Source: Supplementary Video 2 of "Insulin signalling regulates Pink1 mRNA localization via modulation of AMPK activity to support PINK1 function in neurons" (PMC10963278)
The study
The authors use cultured neurons to ask whether metabolic signalling, including the energy-sensing kinase AMPK, influences where the mRNA for the mitochondrial protein PINK1 is found in the cell. Earlier work showed that this mRNA can be carried on mitochondria.

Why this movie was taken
It is the mRNA-only channel of a live recording of a primary mouse hippocampal neuron treated with 20 µM Compound C (CC), a drug used to inhibit AMPK. Green is tagged Pink1 mRNA, labelled by the MS2/PP7-split-Venus method: two coat proteins, each carrying half of Venus, bind stem loops in the mRNA and together give fluorescence. Mitochondria were labelled in a separate channel (Raspberry), shown in a companion video and not here. Single panel; the paper does not say which part of the neuron is shown. The white arrowhead marks an mRNA dot chosen by the authors. Imaging began 20 min after CC was added, one image every 30 s; the printed clock (min:s) runs from 20:00 to 27:00. Scale bar 10 µm.

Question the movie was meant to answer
How do the Pink1 mRNA dots, in particular the marked one, behave over time during CC treatment?

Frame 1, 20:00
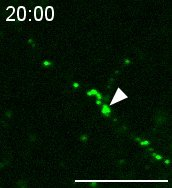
The neuron keeps Pink1 mRNA in discrete particles strung along a thin process, probably so that it can make PINK1 far from the soma. PINK1 marks damaged mitochondria for removal, but the protein lives only about half an hour, so distant mitochondria need a local template. In earlier work, neurons carried this transcript on mitochondria through the outer-membrane protein SYNJ2BP and the RNA-binding protein SYNJ2a, in a way that also required its translation (PMC10903487). The experiment asks whether that association depends on AMPK, by inhibiting the kinase with Compound C, which also hits other kinases.

Venus reports tagged mRNA only where both coat proteins sit on the same transcript. After 20 min in drug, the particles trace a line about 19 µm long. The marked particle is about 1 µm across, so it probably holds several transcripts, and beside it mRNA forms a curved, beaded string nearly 2 µm long. The companion mitochondrial channel of this same field supplies what the RNA alone cannot: the marked cluster caps the tip of a thread of mitochondria about 9 µm long, the string partly overlaps that thread, and the fainter row near the arrowhead follows dimmer mitochondria that continue past the line, so it probably lies in a crossing neurite. Overlap does not prove tethering, and one frame cannot show what the drug has already changed.

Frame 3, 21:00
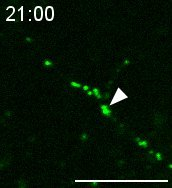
The neuron is rearranging Pink1 mRNA locally while keeping most of it in place. The curved string beside the marked particle opens into separate dots: a gap appears near its far end by 20:30, and by 21:00 a new dot lies just beyond it, while the next particle along the process has lengthened to about 1 µm. This weakens the idea of RNA coating one intact mitochondrion; separate granules, or RNA on mitochondria that shift or divide, fit better.

The marked particle stays within about 0.2 µm and changes from compact to two-lobed, so it is probably a docked cluster whose transcripts are being reshuffled. The small dot between it and the string is lost by 20:30, perhaps merged into it or out of focus. One particle farther along slips about 0.6 µm, far slower than sustained motor transport, though brief runs between images would be missed. Without an untreated neuron, none of this can be assigned to Compound C.

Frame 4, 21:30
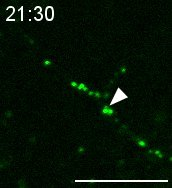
The neuron keeps its main Pink1 mRNA clusters docked while a few smaller particles shift. The marked cluster's centre moves only about 0.2 µm, yet its two lobes, earlier stacked steeply, now lie side by side with a faint dot above. Two RNA granules tethered to one site, or to a mitochondrion that turns, would look like this; so would two clusters jostling in a narrow process.

In the neighbouring string, the elongated particle becomes a compact dot, and a brighter doublet lies just beside it. RNA has probably passed from one to the other, while the arc nearer the arrowhead flattens and dims. This favours separate, regrouping granules.

On the side row, the dot probably moves about 0.9 µm toward the main process, and an isolated dot outside the line shifts about 1.4 µm. If each is the same particle, averages of 0.03–0.05 µm/s suggest brief runs, slow drag or neurite movement. Some RNA therefore remains mobile in Compound C, but whether mitochondria carry it is not visible here.

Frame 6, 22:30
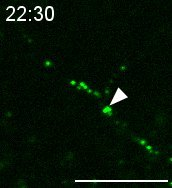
The neuron still holds the marked Pink1 mRNA cluster at one site while smaller particles move around it. The cluster's centre shifts by only about 0.1 µm, but its side-by-side lobes draw into a compact body by 22:00, and a small lobe then protrudes away from the arrowhead. That fits several RNA granules turning or jostling on a shared anchor, and in the companion channel the cluster still overlaps the tip of a mitochondrion.

In the neighbouring string, two dots close up by 22:00 and part again by 22:30, so at least some of this regrouping is reversible contact, and the RNA transfer I inferred earlier is less certain.

Beyond the marked cluster, a bright particle probably travels about 1 µm toward it, mostly after 22:00, and stops beside another that dims; brightening of the faint dot between them could look similar. The side-row dot gives back only about 0.2 µm, so it keeps most of its earlier approach to the main process without reaching it. The isolated dot drifts another 1.5 µm or so and blurs, probably leaving focus.

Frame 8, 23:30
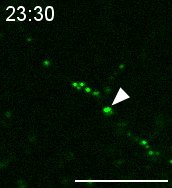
The neuron continues to hold the marked Pink1 mRNA cluster in place (it shifts less than 0.1 µm) while its contact with a mitochondrion begins to weaken. The companion channel shows the mitochondrial tip extending fully under the cluster at 23:00, then overlapping only part of it by 23:30. A single drop cannot yet be called release, because the overlap also dipped and recovered around 21:30. The small lobe still projects at 23:00, then fades into a more compact, side-by-side body by 23:30, so it probably folded back or lost focus.

In the neighbouring string, one member of the doublet and the next dot draw together, from about 0.6 to 0.4 µm apart by 23:00, and form one brighter spot by 23:30. Fusion and close overlap look alike here, and the earlier contact reversed.

Beyond the marked cluster, one bright particle stays put while its partner probably retreats about 0.6 µm, leaving a faint dot between them. A small dot also appears about 1.8 µm ahead of the stationary particle, perhaps RNA released from its faint tail or a granule entering focus. Such short, opposing steps suggest tethered or confined RNA rather than sustained transport.

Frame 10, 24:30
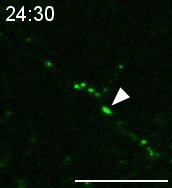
The neuron leaves the marked Pink1 mRNA cluster in place while the mitochondrion beneath it withdraws. The cluster's centre shifts only about 0.1 µm, but in the companion channel the mitochondrial tip slides back along the process, and by 24:30 it ends about 0.6 µm short of the cluster's centre, with little mitochondrial signal left under the RNA. The RNA did not follow, so either its tether to the mitochondrion let go or something else in the neurite holds it more strongly. Meanwhile its side-by-side lobes tilt by 24:00 and close into one smooth ellipse about 1 µm long by 24:30. With the mitochondrion gone from beneath it, that shape is more likely granules packing together in a narrow process than RNA lining the organelle.

The neighbouring string creeps about 0.2–0.3 µm toward the cluster, opposite to the retreating tip, so it is not simply carried by it. The stationary particle on the cluster's other side does not move, which excludes a shift of the whole field. Within the string, the faint third dot merges with or overlaps its neighbour.

The small dot beyond the cluster goes back about 0.5 µm toward the stationary particle and fades into a streak. Without an untreated neuron, the detachment cannot be assigned to Compound C.

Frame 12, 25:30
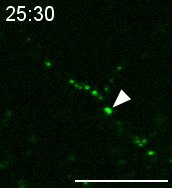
The neuron is spreading out Pink1 mRNA on both sides of the marked cluster, which now stands clear of the mitochondrion it had capped. In the companion channel the mitochondrial tip moves farther away, ending about 1 µm from the cluster's centre by 25:30, while the RNA shifts only about 0.2 µm. The cluster turns lobed at 25:00, then contracts to a compact body about 0.8 µm across. It therefore stays together, and rearranges internally, without visible mitochondrial support, so its granules probably hold to each other or to another structure in the neurite.

The neighbouring string lengthens from about 2.4 to 3.5 µm. Its inner dots creep another 0.5 µm toward the cluster, while after 25:00 the outermost bright dot opens into a dot about 0.6 µm farther out and a weak pair. These dots still overlap the mitochondrial thread, so they probably move along it or beside it rather than riding on one shifting scaffold.

Beyond the cluster, the formerly stationary particle becomes two-lobed, then a loose group of three or four weaker dots, probably including RNA from the streak. It was therefore probably an assembly of granules, and it still lies over a thick mitochondrion. Its partner brightens as an adjacent dot disappears, consistent with merging or focus change.

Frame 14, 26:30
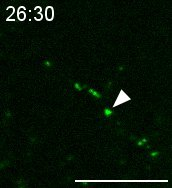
The neuron regathers the Pink1 mRNA it had just spread along the mitochondrial thread, while the marked cluster stays where that thread left it. The cluster's centre shifts only about 0.2 µm as it flattens to about 1 µm across at 26:00, then becomes compact again. In the companion channel the nearest tip of its former mitochondrion remains about 1 µm from the cluster's centre, so the cluster is still free of it and its local retention does not need that contact.

The neighbouring string shortens from about 3.5 to 2.7 µm. Its outermost dot slips back about 0.6 µm by 26:00 and joins the weak pair, so its earlier outward step was not departure. By 26:30 the inner dots form a rod about 1.3 µm long, probably because the middle dot moves 0.6–0.7 µm inward. The rod lies along the mitochondrial thread, so RNA gathered on its surface would fit, although close packing in the narrow process beside it could look the same.

Beyond the cluster, the loose group resolves into two brighter dots, by regrouping or a focus change, while its partner moves about 0.3 µm away. These reversals again favour confinement over sustained transport.

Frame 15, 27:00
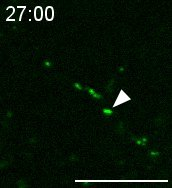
The neuron ends the recording with its marked Pink1 mRNA cluster left behind in the process, detached from the mitochondrion whose tip it once covered. The centre shifts only about 0.1 µm as the compact body flattens to roughly 1 by 0.6 µm, a shape it also took at 26:00, so the cluster probably alternates between a few packings. In the companion channel the tip creeps back slightly but still ends about 0.8 µm from the cluster's centre, without regaining it.

In the neighbouring string, the rod resolves into a bright dot and a dimmer tail toward the cluster, both still over the mitochondrial thread, so dots can change arrangement while the organelle beneath stays continuous. Beyond the cluster, a faint dot probably moves about 0.6 µm to join the two brighter dots, while their partner stays put.

Over seven minutes in Compound C, the marked cluster took no step above about 0.2 µm between images; it was the mitochondrion that moved away. Its stillness is therefore local retention of RNA that has lost its mitochondrion, while neighbouring RNA remained on or beside mitochondria. Whether AMPK inhibition caused the release needs untreated neurons.

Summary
Neurons probably keep Pink1 mRNA in their processes as a local template for short-lived PINK1. Earlier work showed that SYNJ2BP and SYNJ2a can tether this RNA to mitochondria (PMC10903487). Split Venus reports only transcripts carrying both coat proteins, so this movie follows RNA; its carrier is read from the companion mitochondrial channel of the same recording.

At 20:00, 20 min into Compound C, the neuron holds bright RNA clusters along a thin process, and the marked one caps a mitochondrial tip. Over seven minutes this cluster stays within a few tenths of a micrometre while its internal arrangement changes: side-by-side lobes at 21:30, a smooth ellipse at 24:30, a compact body at 25:30 and a flattened one at 27:00. From about 23:30 the mitochondrion slides out from beneath it, has almost no overlap by 24:30, and ends about 1 µm from its centre at 25:30 to 26:30. The RNA is left behind. The neighbouring curved string opens into dots by 21:00–21:30, spreads to about 3.5 µm by 25:30, then regathers, on or beside the mitochondrial thread. Beyond the cluster, one particle loosens into several dots at 25:30 and partly regroups. Most neighbours make short, reversing steps.

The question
The movie answers partly alone and more fully with its companion. In the RNA channel, the marked cluster stays put: from 20:00 to 27:00 its centre shifts only about 0.25 µm net, although its shape changes repeatedly (21:30, 23:30, 25:30, 27:00). Neighbouring dots separate and regroup locally. Excursions that return within 30 s would be missed.

The RNA channel cannot tell a dot on a stationary mitochondrion from one left behind. The companion channel shows the second: the marked RNA loses its mitochondrion because the organelle moves, not the RNA. Other work reports that AMPK phosphorylates SYNJ2BP and so supports this tether (PMC10903487, PMC12858718), which would fit release in Compound C. With no pre-drug or untreated recording, and with the drug's other targets, one event cannot be assigned to AMPK.

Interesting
First, the marked RNA stays together and in place after the mitochondrion leaves, so something else probably holds it. After AMPK inhibition, this mRNA has been reported near endolysosomes (PMC12858718); a synapse or the cytoskeleton could also hold it. I am sure of the separation and unsure of the new anchor. Endolysosomal and synaptic markers, and disruption of actin or microtubules, would test it.

Second, not all RNA lets go: the string and the stationary particle still overlap mitochondria at 27:00. Release may be gradual, or pulling by a moving mitochondrion may reveal a weakened tether. In two dimensions, overlap does not prove attachment. Counting departures from moving mitochondria in treated, untreated and phospho-mutant SYNJ2BP neurons would separate these.

Third, the marked cluster looks narrower at the end, but this is weak evidence for compaction: its early signal is near the display ceiling, which broadens it, and its total falls by about half, much as stationary dots elsewhere do. Bleaching could explain this without RNA loss.

The isolated dot outside the main line probably moves about 2.6 µm by 22:30, then becomes almost too faint to follow. It lies close to dim mitochondria of what is probably the crossing neurite, so it says little about transport along the main one.

